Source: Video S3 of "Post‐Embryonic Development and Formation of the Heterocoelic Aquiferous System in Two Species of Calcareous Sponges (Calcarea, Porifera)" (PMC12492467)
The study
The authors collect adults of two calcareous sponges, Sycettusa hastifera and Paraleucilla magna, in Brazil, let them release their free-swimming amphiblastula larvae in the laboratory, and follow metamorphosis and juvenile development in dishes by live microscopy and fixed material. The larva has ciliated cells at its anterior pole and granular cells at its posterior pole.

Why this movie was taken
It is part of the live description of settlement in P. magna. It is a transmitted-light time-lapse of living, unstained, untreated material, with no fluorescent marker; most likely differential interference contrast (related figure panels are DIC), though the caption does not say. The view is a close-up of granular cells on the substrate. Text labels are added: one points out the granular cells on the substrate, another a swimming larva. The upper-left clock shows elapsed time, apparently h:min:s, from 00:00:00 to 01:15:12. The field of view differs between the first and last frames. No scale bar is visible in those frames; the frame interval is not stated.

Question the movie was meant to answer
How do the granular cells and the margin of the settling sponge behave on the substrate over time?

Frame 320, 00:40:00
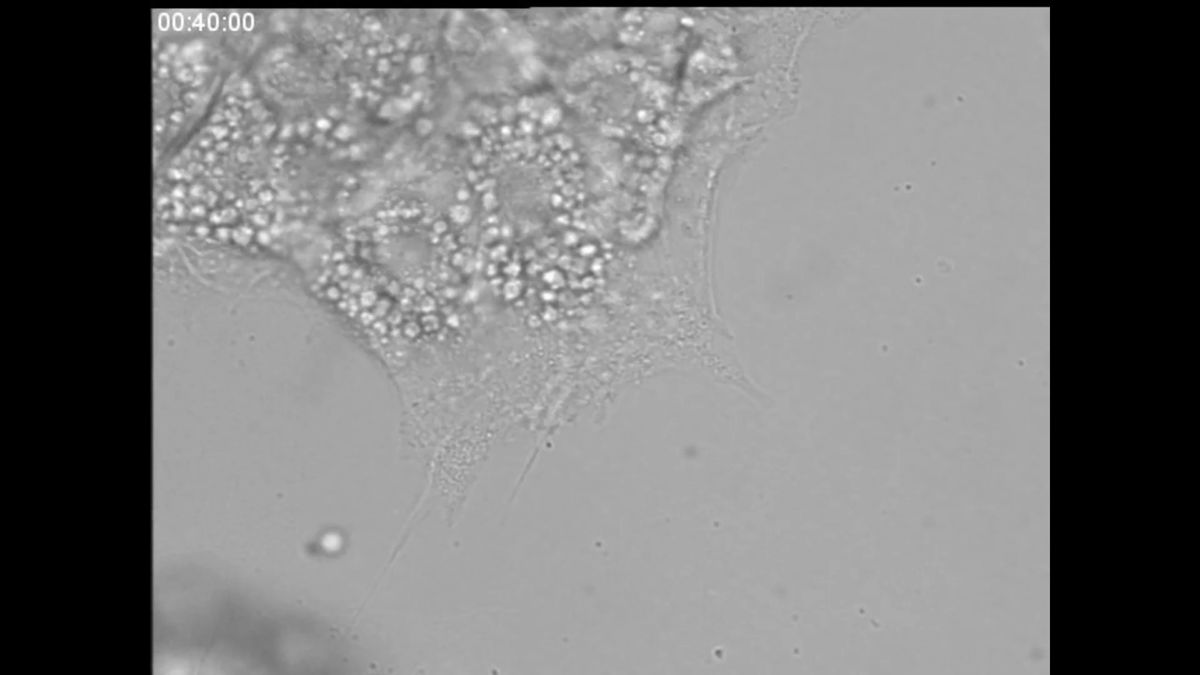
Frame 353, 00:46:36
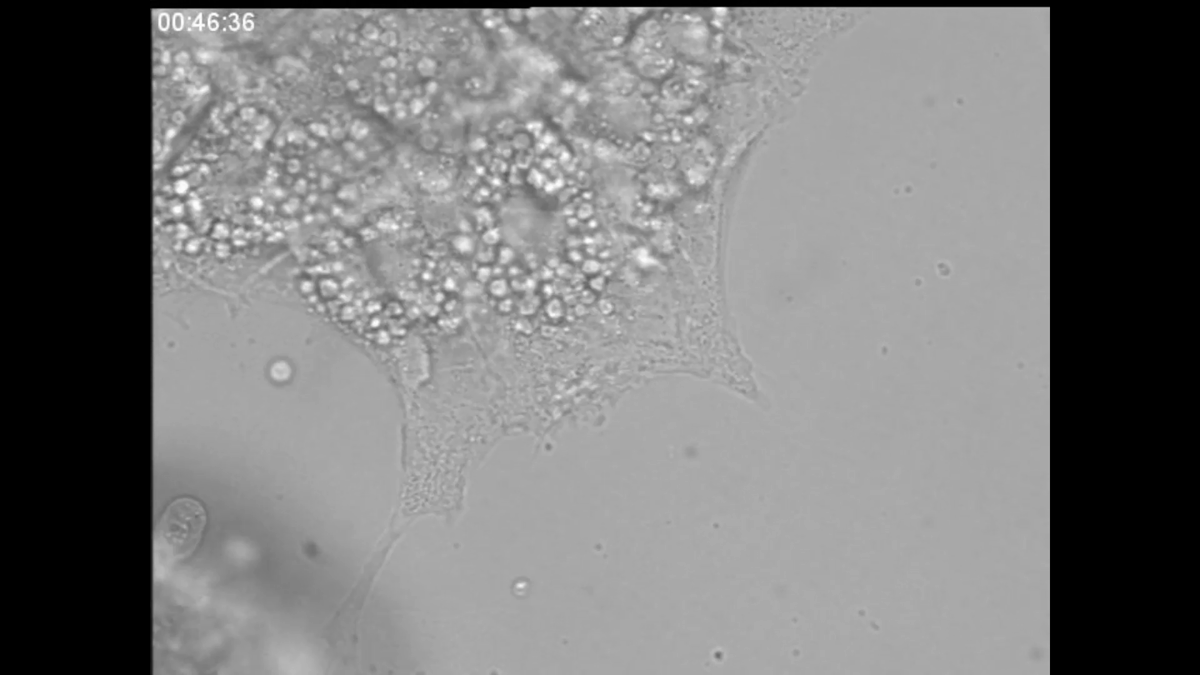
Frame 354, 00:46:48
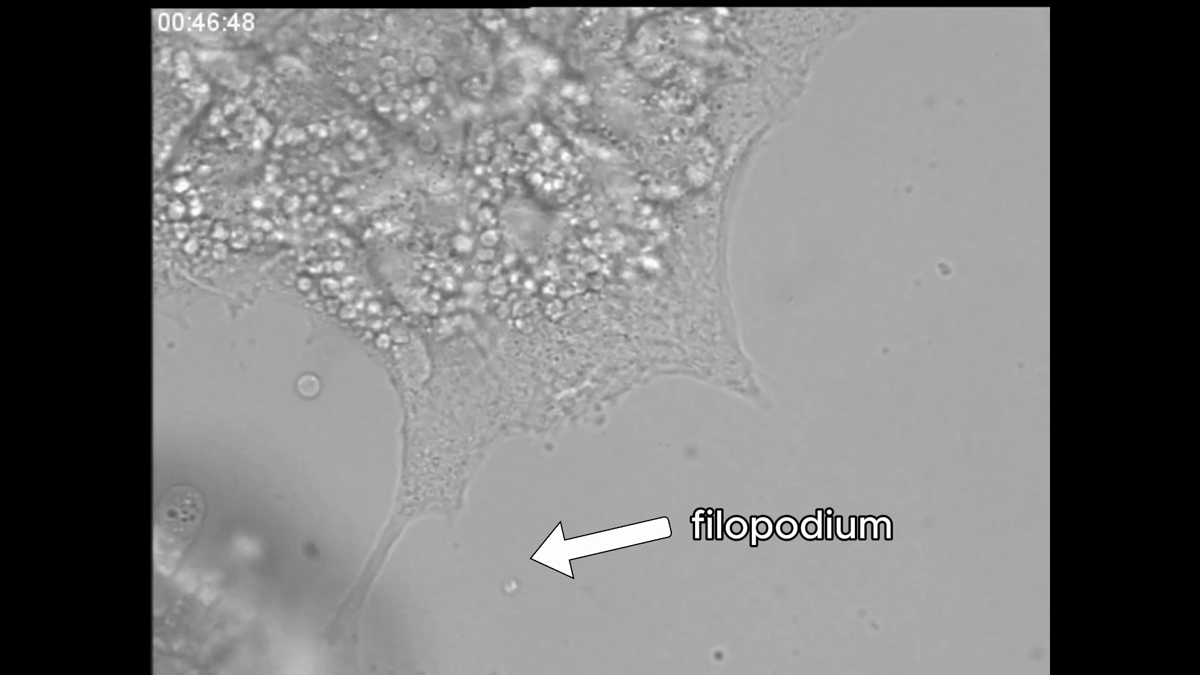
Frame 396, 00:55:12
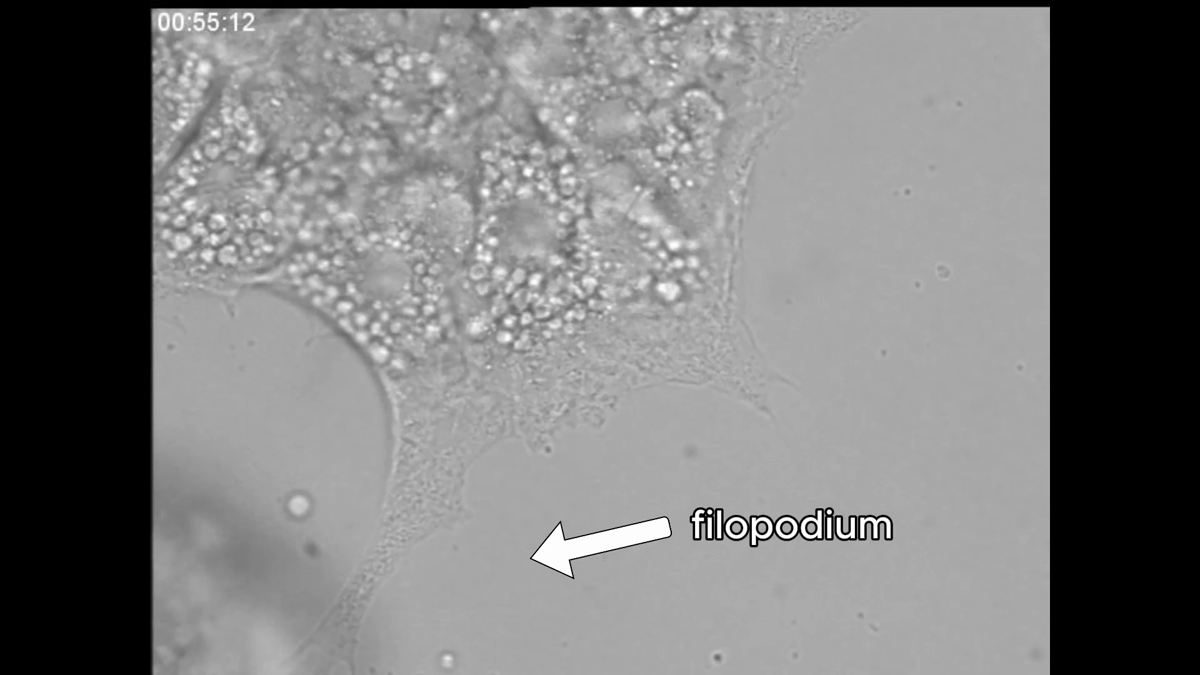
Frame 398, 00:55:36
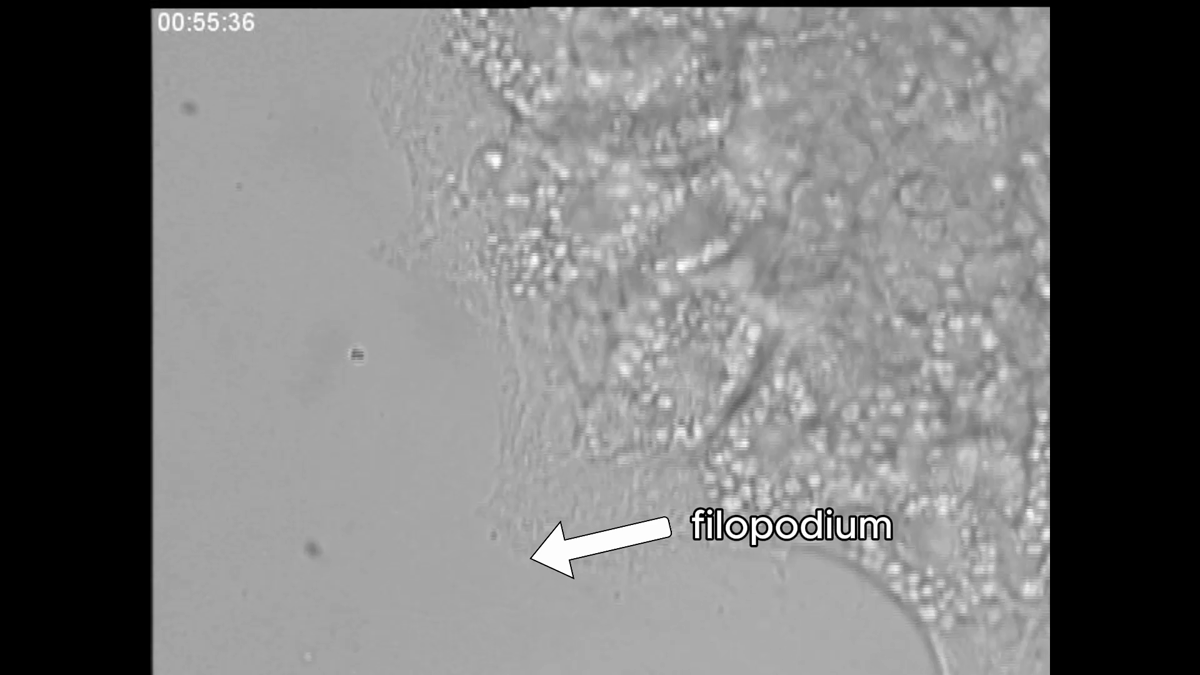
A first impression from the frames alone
An anchored filopodium is converted into a broad lamellar foot, and a cell body follows. Seen: a thin straight process appears by 00:38:36 and its far end splays by about 00:44:48. Finely textured cytoplasm fills the shaft, mostly after 00:51. The fork base becomes a foot by about 01:05 while the outer tip hardly moves. The large inclusions of the cell beside the smooth arc then creep into its base. At the first site (frames 234-269) another filopodium began to fill from its base, and by 00:55:36 its base had become pointed lamella. Known: in some animal cells lamella advances along filopodial adhesions. Inference: early sponge spreading may be routed by a few successful anchors instead of by uniform edge advance. That would be a notable pattern for cells becoming the outer epithelium of a calcareous sponge.

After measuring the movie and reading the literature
Sponge foot grows along a thin anchored process
In one newly settled calcareous sponge, a hair-thin process that appeared on the dish and forked was filled by granular cytoplasm moving outwards from its base until it was a broad foot, and four of the six processes that could be followed were filled in this way at least in part while two vanished.

What is missing comes first: nothing was cut or inhibited, adhesion and actin are not visible, and this is one sponge. So cause and generality are untested. What follows is what can be seen.

A newly settled Paraleucilla juvenile flattens by pushing lamella out from its granular covering cells. The first reader claimed that one thin process becomes a broad foot and that the cell follows. I registered the movie on substrate dots, because the stage drifts and jumps, and the claim holds for the labelled process.

Before it appears the lobe tip is almost still. Between frames 312 and 313 a long bright process is suddenly there; within a minute it is thin and flat, and its end splays within about six minutes. Granular cytoplasm then moves out along the shaft at 8.6 px/min by the clock, with little scatter, and slows sharply near the fork at about 58 min. The shaft widens to about 50-60 px. Large inclusions behind move about 65 px towards the foot, a noisier reading.

Three details of the original account need changing. Filling was continuous, not mostly after 51 min. Only the right prong kept its place; the left prongs shortened and faded. The fork itself crept outwards by roughly 10-20 px.

Of six processes that I could follow by eye, four were filled at least from the base and two vanished unfilled. Conversion is therefore common here but not automatic. Two of two forked processes ended as lamella near the fork; for the first site this rests on one later view and a modest image match. The margin alongside was not static: the right flank gained about 15 px net and the left arc about 45 px, against over 200 px along the process.

The wider inference, that a few anchors route spreading, is only partly supported. The lobe already pointed that way, and an earlier process had been filled at the same tip, so pre-existing direction remains a serious rival. S4, which starts later, gave no repeat in sampled frames.

The source paper labels filopodia and long pseudopodia (Figs 2e, 2f) and describes spreading, but in what I read it does not follow any process to its fate. In fibroblasts lacking Arp3, filopodia serve as tracks for advancing cytoplasm, and lamellipodia pause at or overrun filopodial adhesions in rat fibroblasts. This is a measured new instance, in a calcareous sponge, of a known way of spreading; slowing at the fork is the part worth counting elsewhere.

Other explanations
1. The lobe was advancing that way anyway and the process only marks the direction. For: the lobe pointed there from frame 273, and an earlier tip process had already been filled. Against: the front was almost still (66-80 px) for about 6 min before the process landed, then moved steadily along its line and slowed at the fork. Timing alone cannot exclude it. Likelihood 0.4 as a contributor.
2. Passive stretching of an attached strand. For: the concave arcs look tensed. Against: the strand widens from 0 to about 50-60 px while granules move out over registered substrate. Likelihood 0.07.
3. Drift, focus or splice artefact. Against: dot registration and an along-axis texture measure. Likelihood 0.03.
4. Effect of the other larva. Against: its body is out of focus while the prongs are sharp, and the first site has no larva in view yet shows base filling. Likelihood 0.05.

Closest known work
Nearest opened: PMC7882613 (passages): Arp3-deficient mouse fibroblasts put out long filopodia that then served as tracks for the advance of cytoplasm between them. Same: process first, cytoplasm after. Different: mutant mammalian cells, many filopodia with cytoplasm between them, not one shaft.
PMC4167701 (passages): lamellipodia advance to and pause at filopodial shaft adhesions in rat fibroblasts, or overrun them. Different: adhesion reporter, mammalian cell.
PMC13336810 (passages): calcareous sponge development review; the passages found do not describe this.
PMC12492467 (source, opened): names filopodia only.
PMC2639383 and PMC3817791: not opened, abstract openings only.
Growth-cone filopodia that dilate: from memory, a lead only.
Left as new: the measured case in a settling calcareous sponge, with slowing at the fork.

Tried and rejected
Front by simple texture threshold and by step detector: failed because of granule gaps and fork edges; along-axis gradient worked. Joining fields by a large template failed (0.14); dot matching worked. Background phase correlation was inconsistent. An edge trace for the early lobe-tip process locked on a substrate dot. Rejected claims: filling mostly after 51 min; all outer tips stationary; front stopping dead at the fork. A repeat in S4 was sought and not found.

